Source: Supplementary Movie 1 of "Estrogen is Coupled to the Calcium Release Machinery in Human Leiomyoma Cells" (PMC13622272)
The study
The authors use HuLM cells, an immortalised (telomerase) human uterine leiomyoma (fibroid) line, to test whether estrogen acts on intracellular calcium and whether the membrane estrogen receptor GPR30 is involved.

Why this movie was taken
It is the live recording that goes with the still images of cells given 17β-estradiol (E2), probably 1 µM. Cells were serum-starved for 24 h, loaded with the ratiometric calcium dye Fura-2 (excitation 340 and 380 nm) and filmed on a widefield microscope, 40X objective. Colour shows the Fura-2 ratio: blue is baseline, green/yellow is higher cytosolic calcium. Single panel, no clock or scale bar visible in the frames supplied. The methods give one image every 2 s, but the movie's own frame interval is not stated. E2 is added after a baseline of 1 min (methods) or 2 min (figure legend). The other supplementary movie uses a GPR30 antagonist before E2; the match here rests on file order.

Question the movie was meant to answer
Does cytosolic calcium in these cells change during a recording with E2 addition, and if so, in which cells, when and how?

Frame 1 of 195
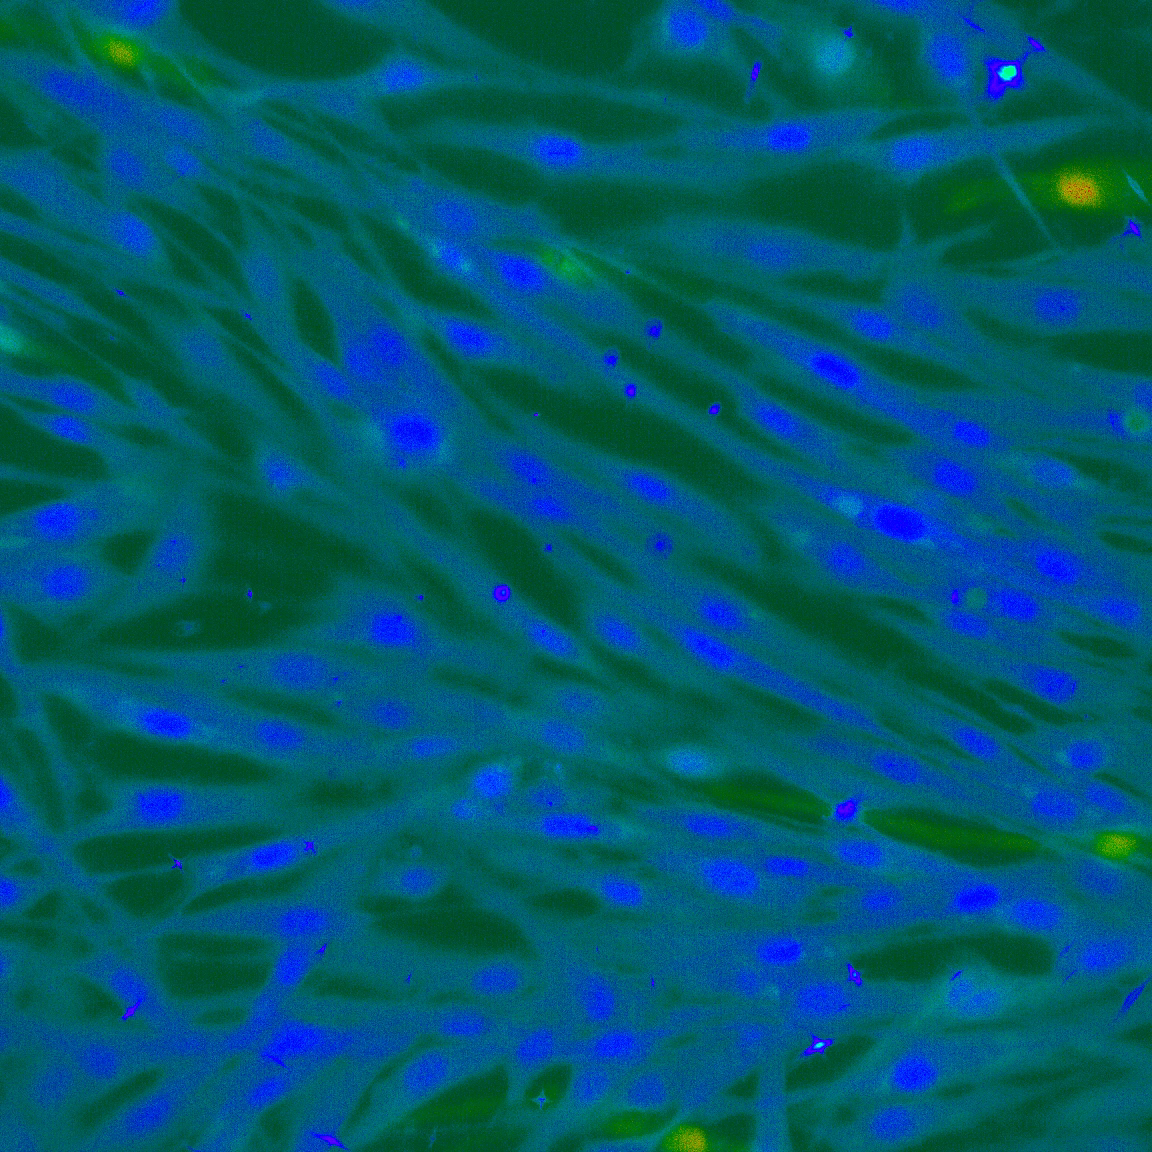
These are human fibroid (leiomyoma) cells, transformed descendants of uterine smooth muscle. They have grown into a near-confluent sheet of long, spindle-shaped cells lying in aligned bundles, each with an oval nucleus. Cells like these normally hold cytosolic calcium near 100 nM, because pumps push it out of the cell and into the endoplasmic reticulum. Opening IP3 receptors on that store, or channels in the plasma membrane, raises it within seconds. The experiment asks whether estradiol can trigger such a rise, which would be too fast for the classical route through gene transcription and would point to signalling from a membrane-associated receptor such as GPR30.

If the recording begins with the stated baseline, estradiol has not yet been added. Nearly all cells are at rest, with a uniformly low Fura-2 ratio. Their nuclei read lower than the surrounding cytoplasm, but nuclei and cytoplasm of equal dye brightness read alike. The difference therefore probably comes from background diluting the thin, dim cytoplasm, not from lower nuclear calcium. Empty gaps contain little dye, so their ratio says nothing about calcium.

A handful of scattered cells already have a high ratio, strongest over the nucleus. They are probably firing spontaneously or are stressed and leaky; later frames should separate a transient from a sustained elevation. Two dim, spindle-shaped areas on the right, next to one of these cells, read higher than the true gaps, so they are probably thinly loaded cell bodies. Neighbours are quiet, so no calcium is visibly spreading between cells.

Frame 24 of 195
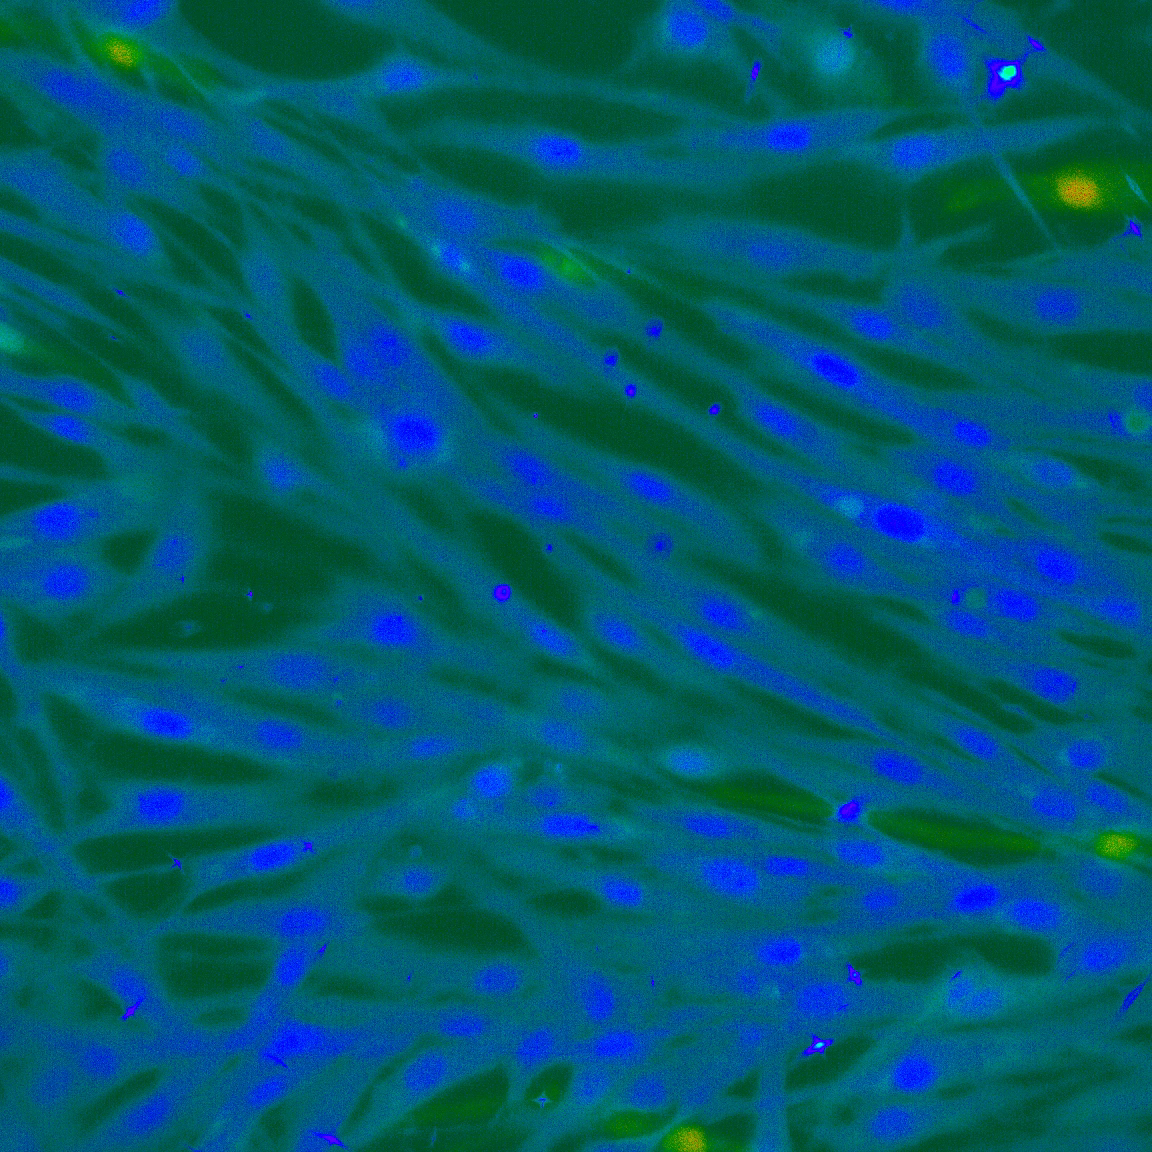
The sheet stays at rest: no cell shows a calcium rise that stands out from frame-to-frame flicker, and the low Fura-2 ratio holds steady in both cytoplasm and nuclei. Calcium extrusion and uptake into the endoplasmic reticulum are evidently keeping pace with leak. If each movie frame is one 2 s image, about 46 s have passed, which still falls within either stated baseline, so this flat stretch probably shows the cells before estradiol.

The few high-ratio cells have kept almost the same level throughout, which weakens the earlier suggestion that they were firing spontaneously. A calcium spike fed by IP3 receptors usually falls within tens of seconds as the pumps clear it. A fixed elevation fits damaged cells that cannot restore their calcium gradient, or poorly dye-loaded cells whose ratio is unreliable. Their neighbours remain quiet, so these cells are not visibly triggering a wave, and they should not be counted as estradiol responders later.

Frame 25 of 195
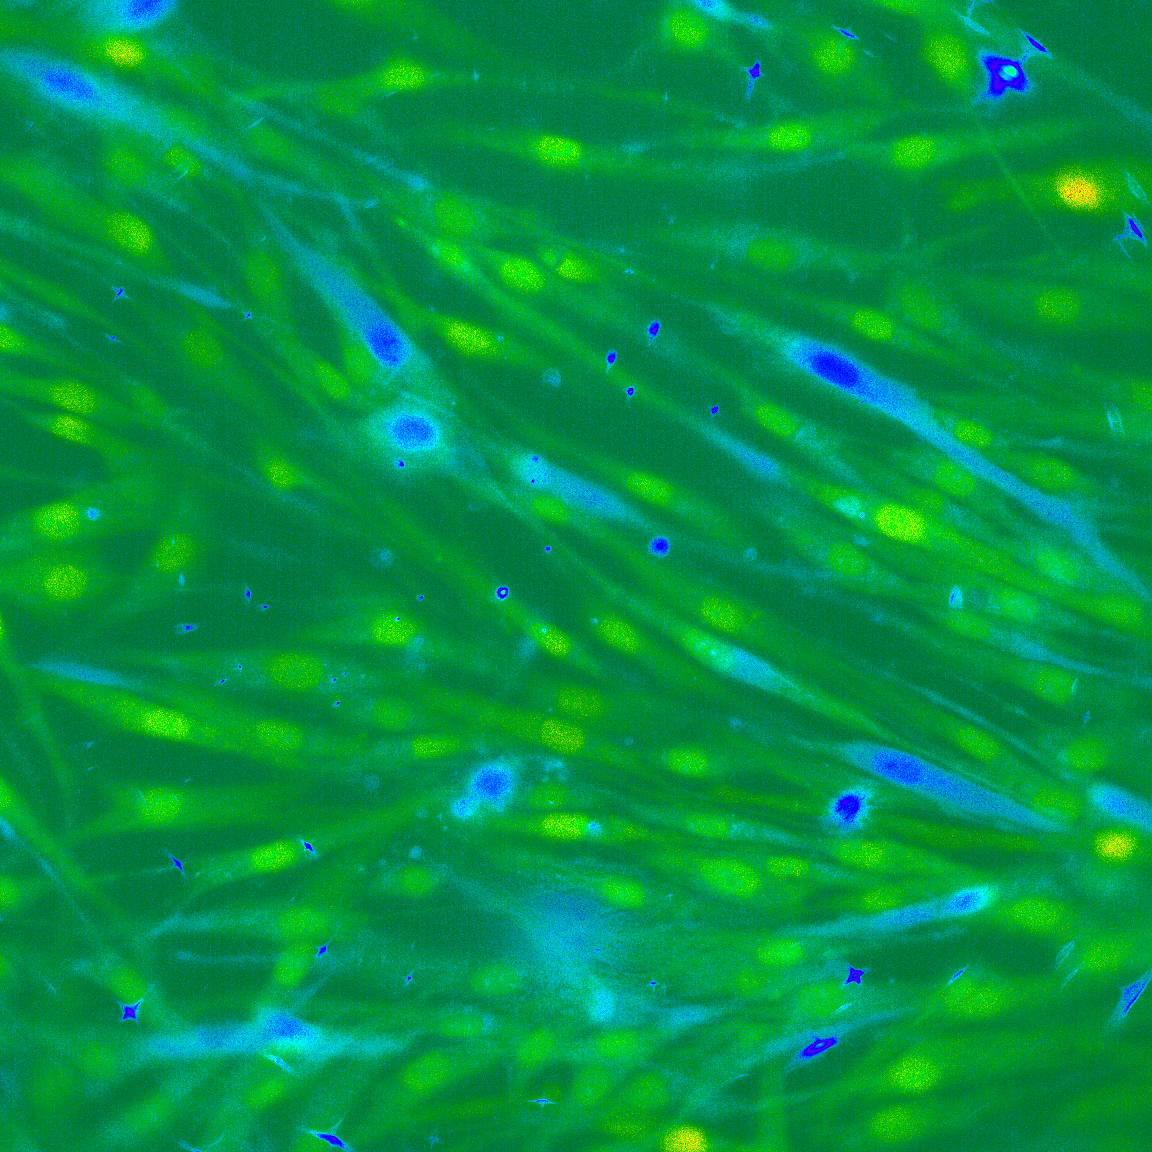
Most fibroid cells raise their cytosolic calcium within a single frame, as cells across the sheet move from a low to a clearly higher Fura-2 ratio; about nine in ten measured nuclei cover more than half of their full rise in this step. No wave spreads from a starting cell, which fits a bath-applied stimulus, probably estradiol, reaching all of them at nearly the same time. Such speed excludes a transcriptional response and would suit IP3-driven release from the endoplasmic reticulum or channel entry; the frames cannot say which.

Nuclei now read higher than cytoplasm, reversing the resting pattern. Both patterns are expected if a fixed background pulls thin, dim cytoplasm toward a middle ratio while the brighter nuclear region shows more of the true swing, so a special nuclear calcium rise need not be assumed.

About ten cells stay low beside responding neighbours, so sensitivity or timing differs between cells. The already elevated cells barely change. Empty gaps brighten but keep almost the same ratio, so a field-wide background correction does not explain the jump. The sheet also loses focus and a hazy patch appears, both consistent with fluid being added.

If this is the addition, it came before the stated 1 min, frames are more than 2 s apart, or recording paused.

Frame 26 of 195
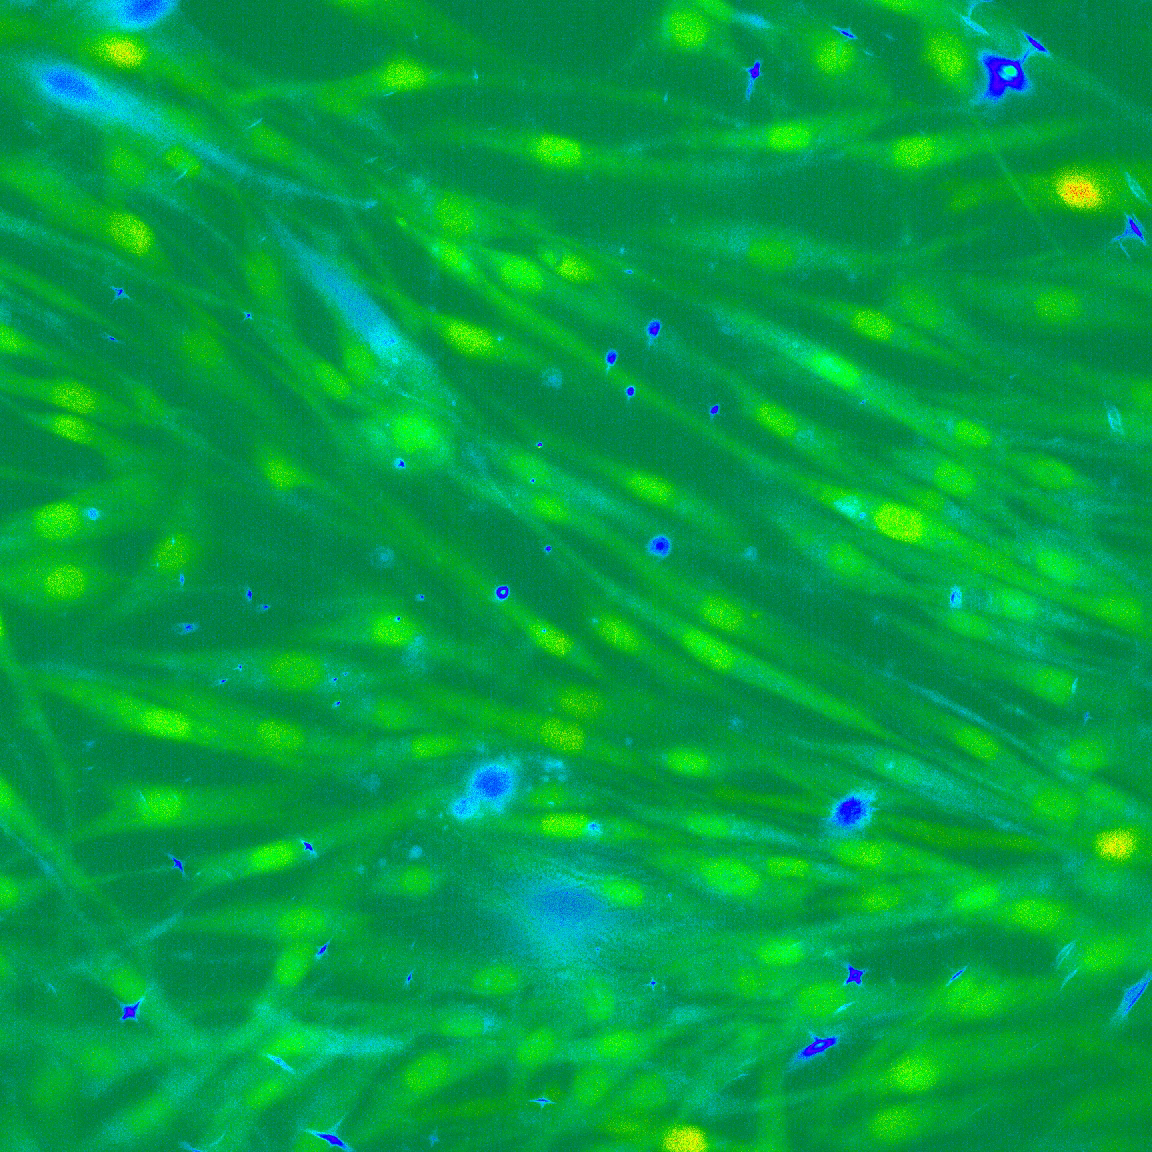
Most of the late cells now fire, so what set them apart one frame ago was mainly latency, not an inability to respond. Several spindle cells that were low in both nucleus and cytoplasm now match or approach their neighbours. Because they are scattered among early responders, uneven mixing of the stimulus is an unlikely cause. Each cell probably has its own delay in reaching the threshold for regenerative calcium release, set by receptor number, IP3 production or store filling, although channel entry remains possible.

One central spindle cell is still part-way: its nucleus has risen roughly half-way while the process behind it stays low, so calcium is not yet uniform along it. The cell-free gaps hold their ratio again, so a field-wide correction cannot explain these late rises.

Early responders hold their level. Two rounded cells and two cells near one edge of the field still have low nuclei; one of the latter shows a slightly higher cytoplasm, perhaps an early rise. A hazy low patch among the lower bundles was absent before the rise, so it is probably floating material out of focus, not an attached cell that failed to respond.

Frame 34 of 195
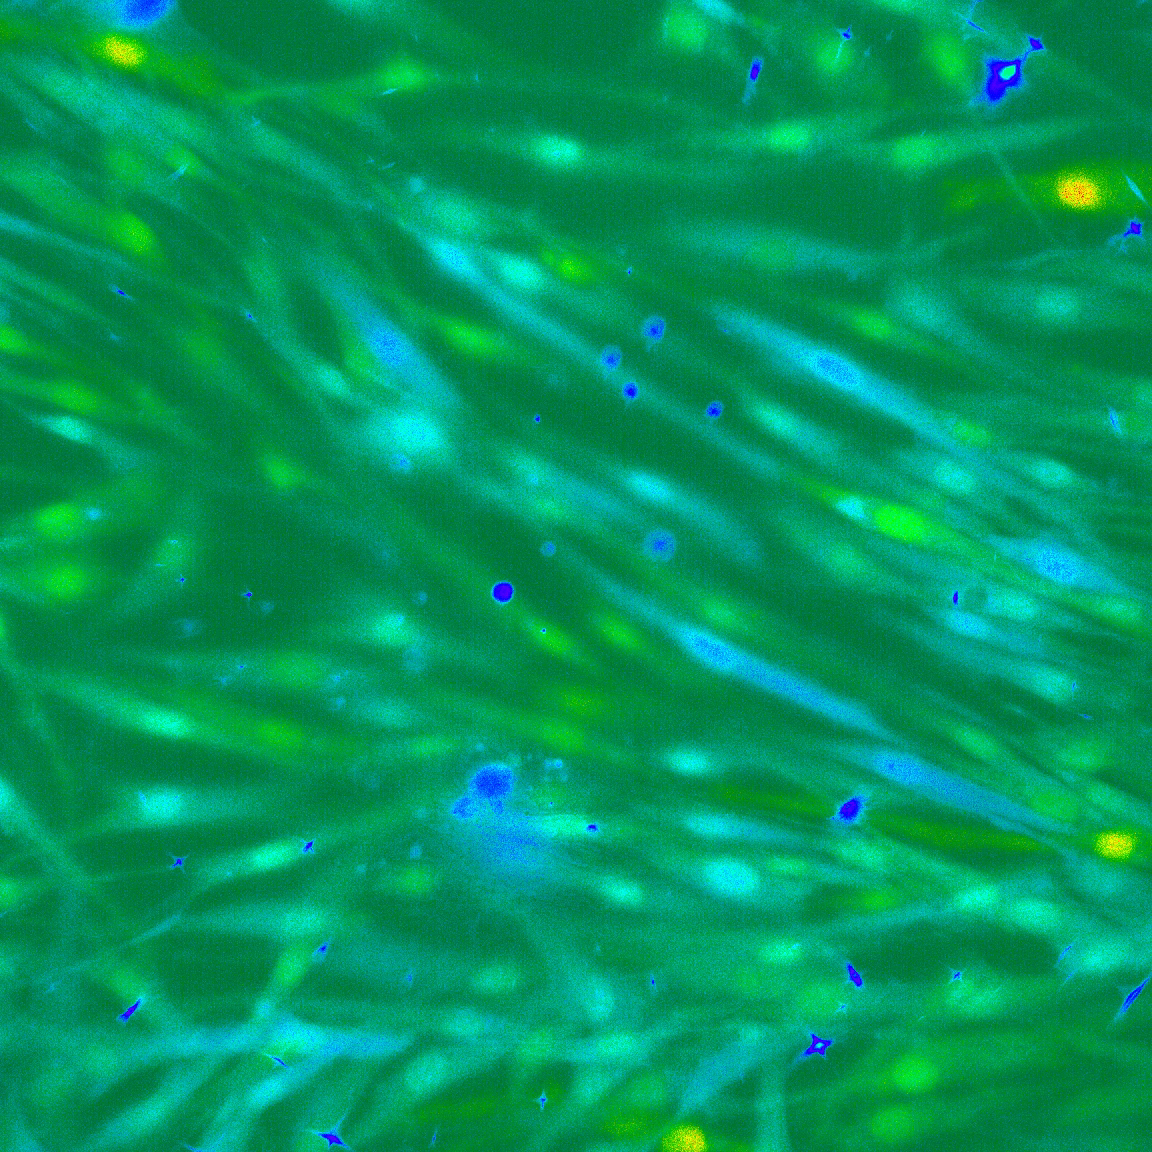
The fibroid cells are now clearing calcium: the peak has passed, and the Fura-2 ratio is falling gradually, unlike the near-instant rise. The typical nucleus has lost about a third of its rise. Release or entry has probably waned, letting endoplasmic reticulum and plasma membrane pumps take over. The decline is not a field-wide correction, because neighbouring cells fall at very different rates while the ratio in the gaps hardly changes.

A long spindle cell in the central bundle begins to fall early, about two frames after its peak, and is now roughly two-thirds of the way back. Cells close beside it still have raised nuclei, so each cell probably sets its own recovery through pump capacity and remaining influx. The always-high cells stay high, which again suggests damage or unreliable dye signal.

One low spindle cell near the edge climbed slowly after the previous frame and peaked only around frame 30, long after its neighbours, and it is still raised; some cells therefore respond late and gradually. A cell cut by the upper edge of the field stays low, as does the rounded pair. These few are the only clear non-responders, and the rounded shape of the pair suggests poor attachment or health.

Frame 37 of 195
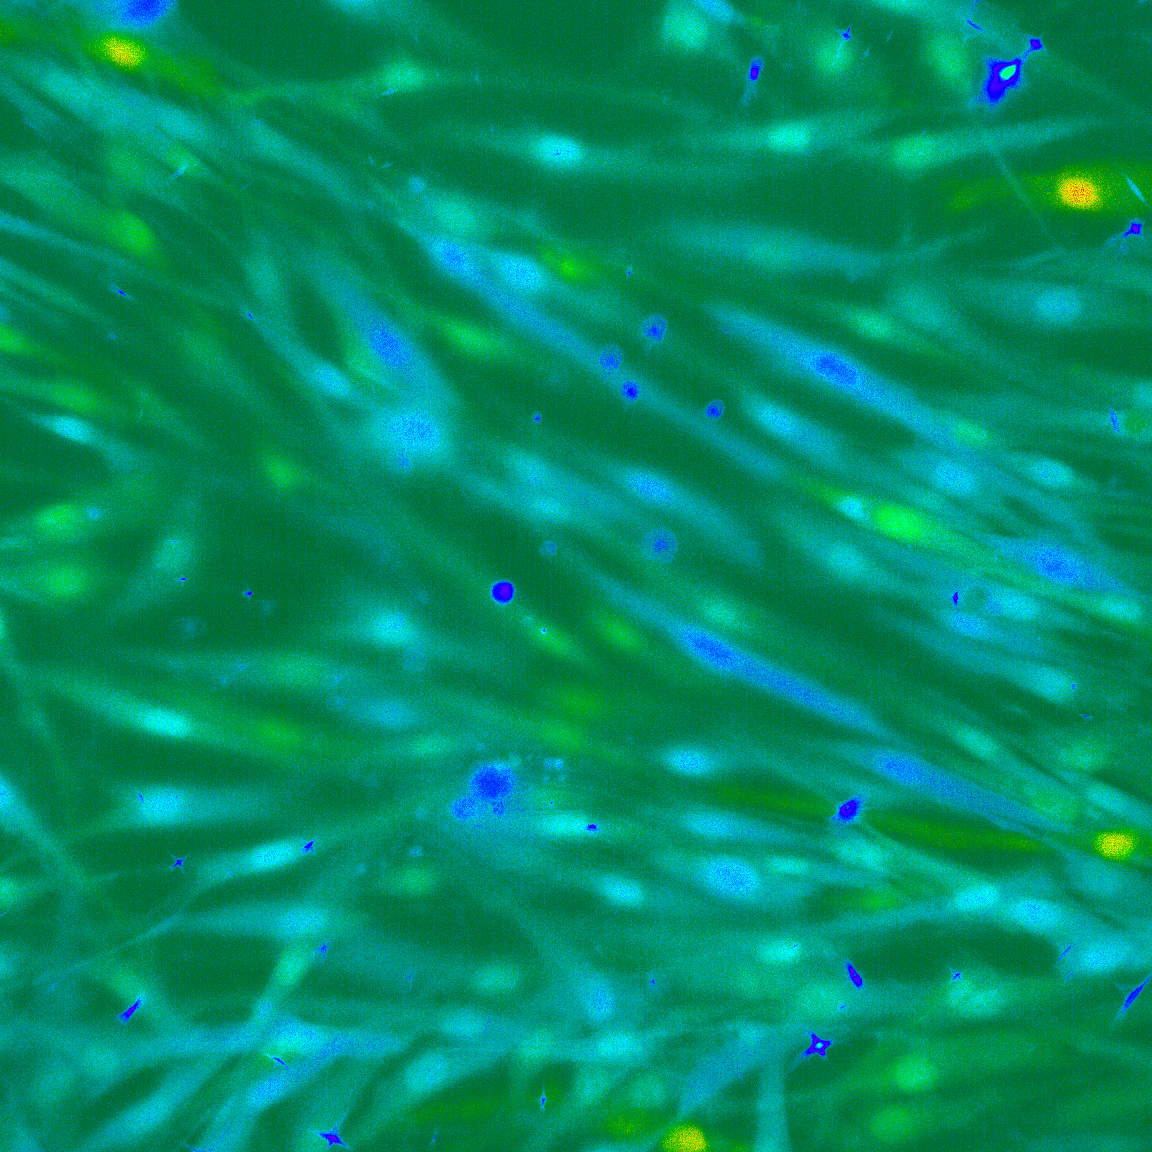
Calcium clearance now dominates across most of the sheet. Cells that were still raised fall a little in every frame, with no new risers and no second spikes, so this stretch looks like recovery from one shared transient, without oscillation. The typical nucleus is now about half-way back to rest. Pumps into the endoplasmic reticulum and out through the plasma membrane are probably outpacing whatever release or entry remains.

Several neighbours of the early-recovering spindle cell now follow it down, so part of the earlier contrast was timing. In some of them, and in a large cell beside the central bundle, the nucleus has dropped to or below its surroundings, approaching the resting pattern. That return tracks the cell's recovery as a whole; it does not show calcium leaving the nucleus separately, because background dilutes the thin cytoplasm more than the thick nuclear region.

Recovery remains uneven: a minority of cells still have raised nuclei, perhaps from slower pumping or continued entry. The always-high cells barely change. The hazy patch has faded and exposes attached cells, which strengthens the floating-material reading.

